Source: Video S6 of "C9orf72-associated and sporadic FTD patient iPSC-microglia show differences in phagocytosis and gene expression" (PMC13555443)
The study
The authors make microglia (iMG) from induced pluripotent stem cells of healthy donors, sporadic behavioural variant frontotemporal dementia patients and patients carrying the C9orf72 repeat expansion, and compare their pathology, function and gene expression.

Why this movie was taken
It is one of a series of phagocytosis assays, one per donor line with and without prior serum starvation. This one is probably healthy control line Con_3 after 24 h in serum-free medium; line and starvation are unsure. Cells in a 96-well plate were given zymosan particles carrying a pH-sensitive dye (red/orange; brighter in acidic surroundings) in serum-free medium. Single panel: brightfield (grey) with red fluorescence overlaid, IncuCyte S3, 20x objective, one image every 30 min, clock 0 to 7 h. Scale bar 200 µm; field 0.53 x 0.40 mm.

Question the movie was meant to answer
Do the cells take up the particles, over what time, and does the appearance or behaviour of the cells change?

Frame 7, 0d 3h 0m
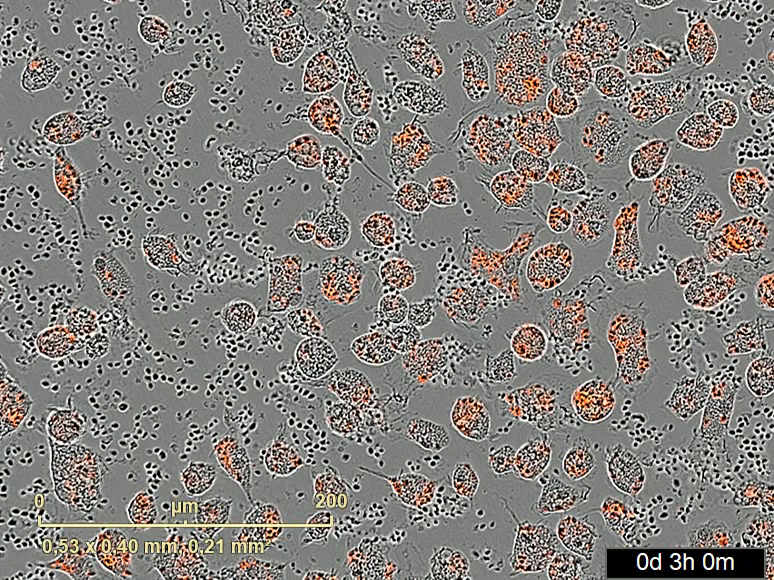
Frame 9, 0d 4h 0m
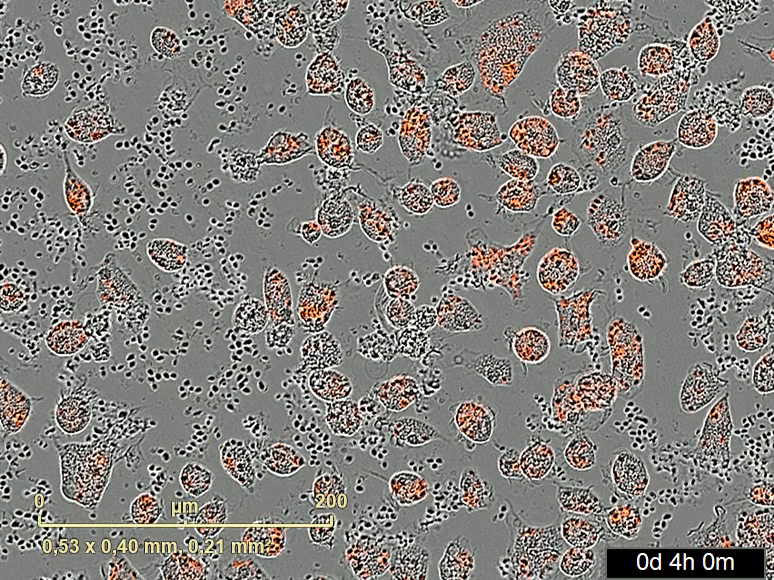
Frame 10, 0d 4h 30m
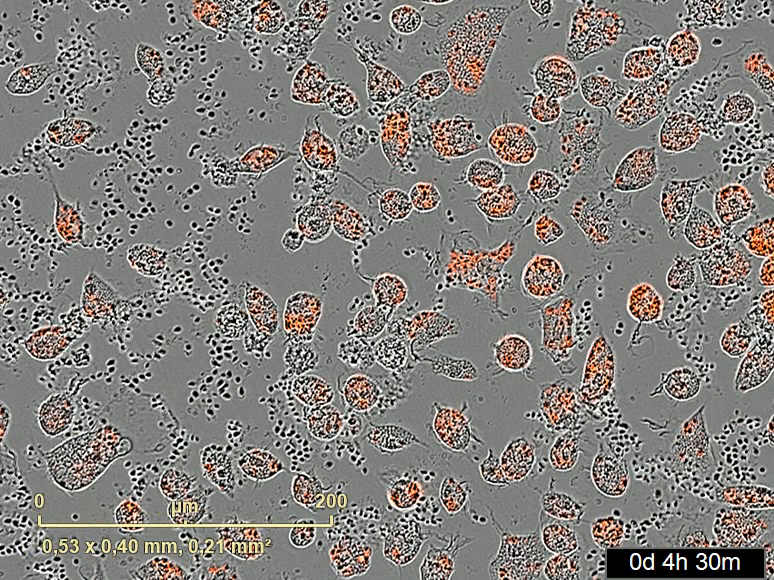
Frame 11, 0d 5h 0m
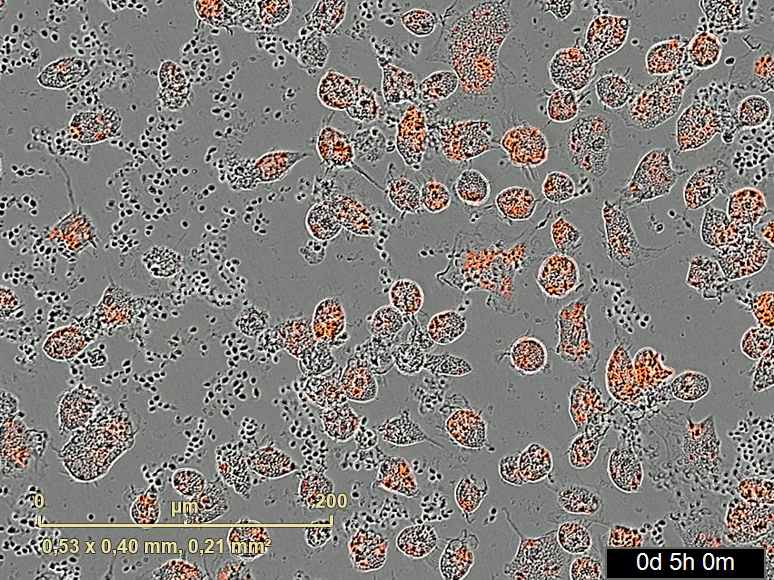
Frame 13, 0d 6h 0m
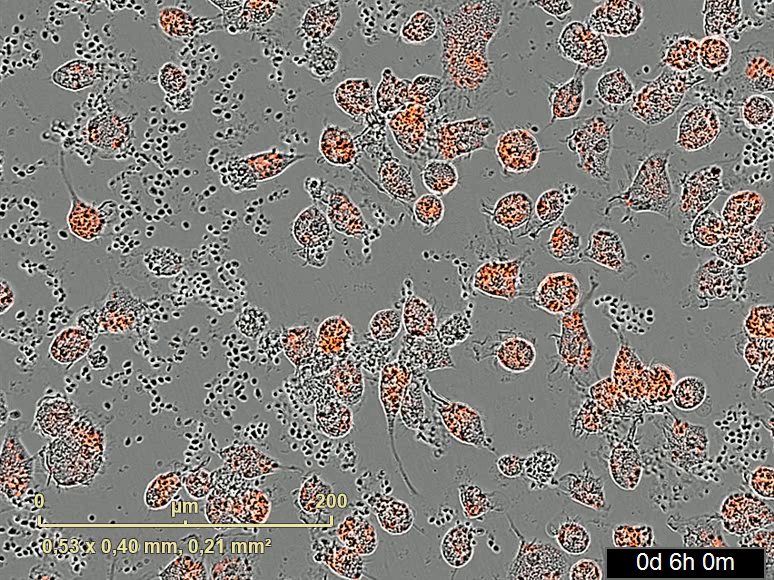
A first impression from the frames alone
A dark pile of zymosan appears about where a loaded migrating cell had just been sitting. At 4 h 30 only a few dark particles lie between the rectangular cell and the round loaded cell. At 5 h the loaded cell has left, and a compact dark group of clearly more particles lies close to its former position. A looser particle field on its other flank has largely gone over the same interval. Three explanations fit: the cell shed a surface-bound, never-internalised load as it moved off; it expelled particles from phagosomes, which would darken in neutral medium (non-lytic expulsion is known for some yeasts in macrophages); or processes dragged the neighbouring field into place. Shedding or expulsion would make net signal understate uptake and could contribute to the plateau. The appearance of the pile is seen; its origin is inference, and 30-minute gaps hide the event.

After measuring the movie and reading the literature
Dark zymosan pile is mostly old particles moved
In the one event examined, the pile of uneaten yeast particles that seems to appear where a loaded microglial cell had been is mostly a group already lying against a neighbouring cell half an hour earlier, now about 18 micrometres away, and nothing shows that the loaded cell dropped or spat it out.

Limits first. This is one event in one movie, hidden in a 30-minute gap. No particle can be followed through it, and no label separates inside from outside. The decisive test, fast imaging with an outside label, cannot be run here.

The first reader saw a dark zymosan heap at 5 h about where a loaded microglial cell had been, and suggested shedding or expulsion. The heap is real. That it is newly added material is not supported.

The stage jumps 16 px between 4 h 30 and 5 h. After registration, the heap lies beside the loaded cell's former outline, in the strip next to the rectangular cell. That strip already held a packed group along the rectangular cell's edge, plus a large doublet and a short chain; the first reader reported only a few.

Strip counts are 17 and 16; over eight settings the change averages +1.4, from -2 to +3, within the later frame-to-frame scatter. Against me, five settings and my own eye count favour 2-3 more objects. A control with particles added in crowded places recovered only about half, so several extra particles could hide. A wholly new heap could not, because the group beside the rectangular cell falls from 11 to 1 as the centre rises from 9 to 17. The centroid shift is 17.7 µm. The large doublet persists at one end.

From 2 h 30 a dark group is visible at the rectangular cell's skirt, then along its edge, then detached at 5 h; the heap moves again later. That skirts or processes moved it is inference. It may have been stuck to the rectangular cell and released by it.

Heap particles carry essentially no red, and the summed red of the loaded and teardrop cells does not fall. Both argue against expulsion, but the overlay is uncalibrated. Two facts stay unexplained: the right-hand field vanished (31 to 2), and the wider count rose from 22 to 30 one frame earlier.

Of four other movies, three run out of free particles. In mmc14, dark external clumps persist and shift with cells and processes in two regions, judged by eye.

The paper describes uptake and motile processes, not this; Figure 6 intensity rises to 7 h. The nearest opened paper is PMC3791455, on macrophage protrusions handling surface-bound bacteria. Expulsion of live Candida is known but rare (PMC3430864).

Verdict: the apparent new deposit is most likely old particles moved (about 80%). Low interest.

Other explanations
(1) The loaded cell shed a surface-bound load that makes up most of the pile: about 8%. For: it left in this interval and the pile lies beside its old position; a gain of several particles is within the counting limit. Against: no clear net gain, and the group beside the rectangular cell emptied in step; the pile is not on the loaded cell's footprint.
(2) Expulsion from phagosomes with loss of glow: about 2%. For: known for live yeasts (PMC3430864). Against: no glowing-then-dark particle; summed red did not fall, though an uncalibrated overlay could hide loss of a few particles.
(3) The right-hand field supplied most of the pile: about 7%. For: it vanished in the same interval (31 to 2). Against: the rectangular cell's group left its place and suffices by number. But where either group went is inferred; the count beneath the aggregate did not rise (14 to 10), so the right-hand field's fate is unknown.
(4) Mixed or other origin: about 3%.
Stage drift is real (16 px) and can mislead when unregistered frames are compared; it does not create the pile.

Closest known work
Nearest: PMC3791455 (opened in passages). Macrophage filopodia hold and lamellipodia lift surface-bound E. coli; it cites earlier reports of filopodia pulling targets, while its own bacteria were not moved by filopodia alone. Same: phagocyte protrusions handle external particles. Differs: single bacteria; here a group of zymosan displaced, mover unseen. Nothing mechanistic is left as new.
PMC3430864 (opened in full): expulsion of live Candida from J774.1 cells, <1% in 6 h. Here: killed particles and no exit seen.
PMC3694118 (passages): leukocytes take ingested zymosan from loaded monocytes; cell-to-cell transfer, not an external pile.
PMC5012892 (passages): uneaten pHrodo S. aureus gives no red signal, and S. aureus uptake plateaus; supports reading dark particles as not in acidic compartments.
PMC7046190 and PMC9302974: abstracts only, Cryptococcus expulsion.

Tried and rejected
Unregistered comparison: 16 px jump. One count threshold: replaced by eight settings, box jitter and dark area. My first claim that a gain of 8 would certainly show: withdrawn after crowded spike-in recovered only about half. Red loss from the loaded cell alone: it touches the teardrop at frame 11, so only the sum was used. One-to-one tracking: not possible at 30-minute gaps. A first run of the crowded control printed nothing and was repeated. Whether particles were inside, on or beside a cell could not be tested: no outside label. The link to a signal plateau is not supported by Figure 6 intensity.

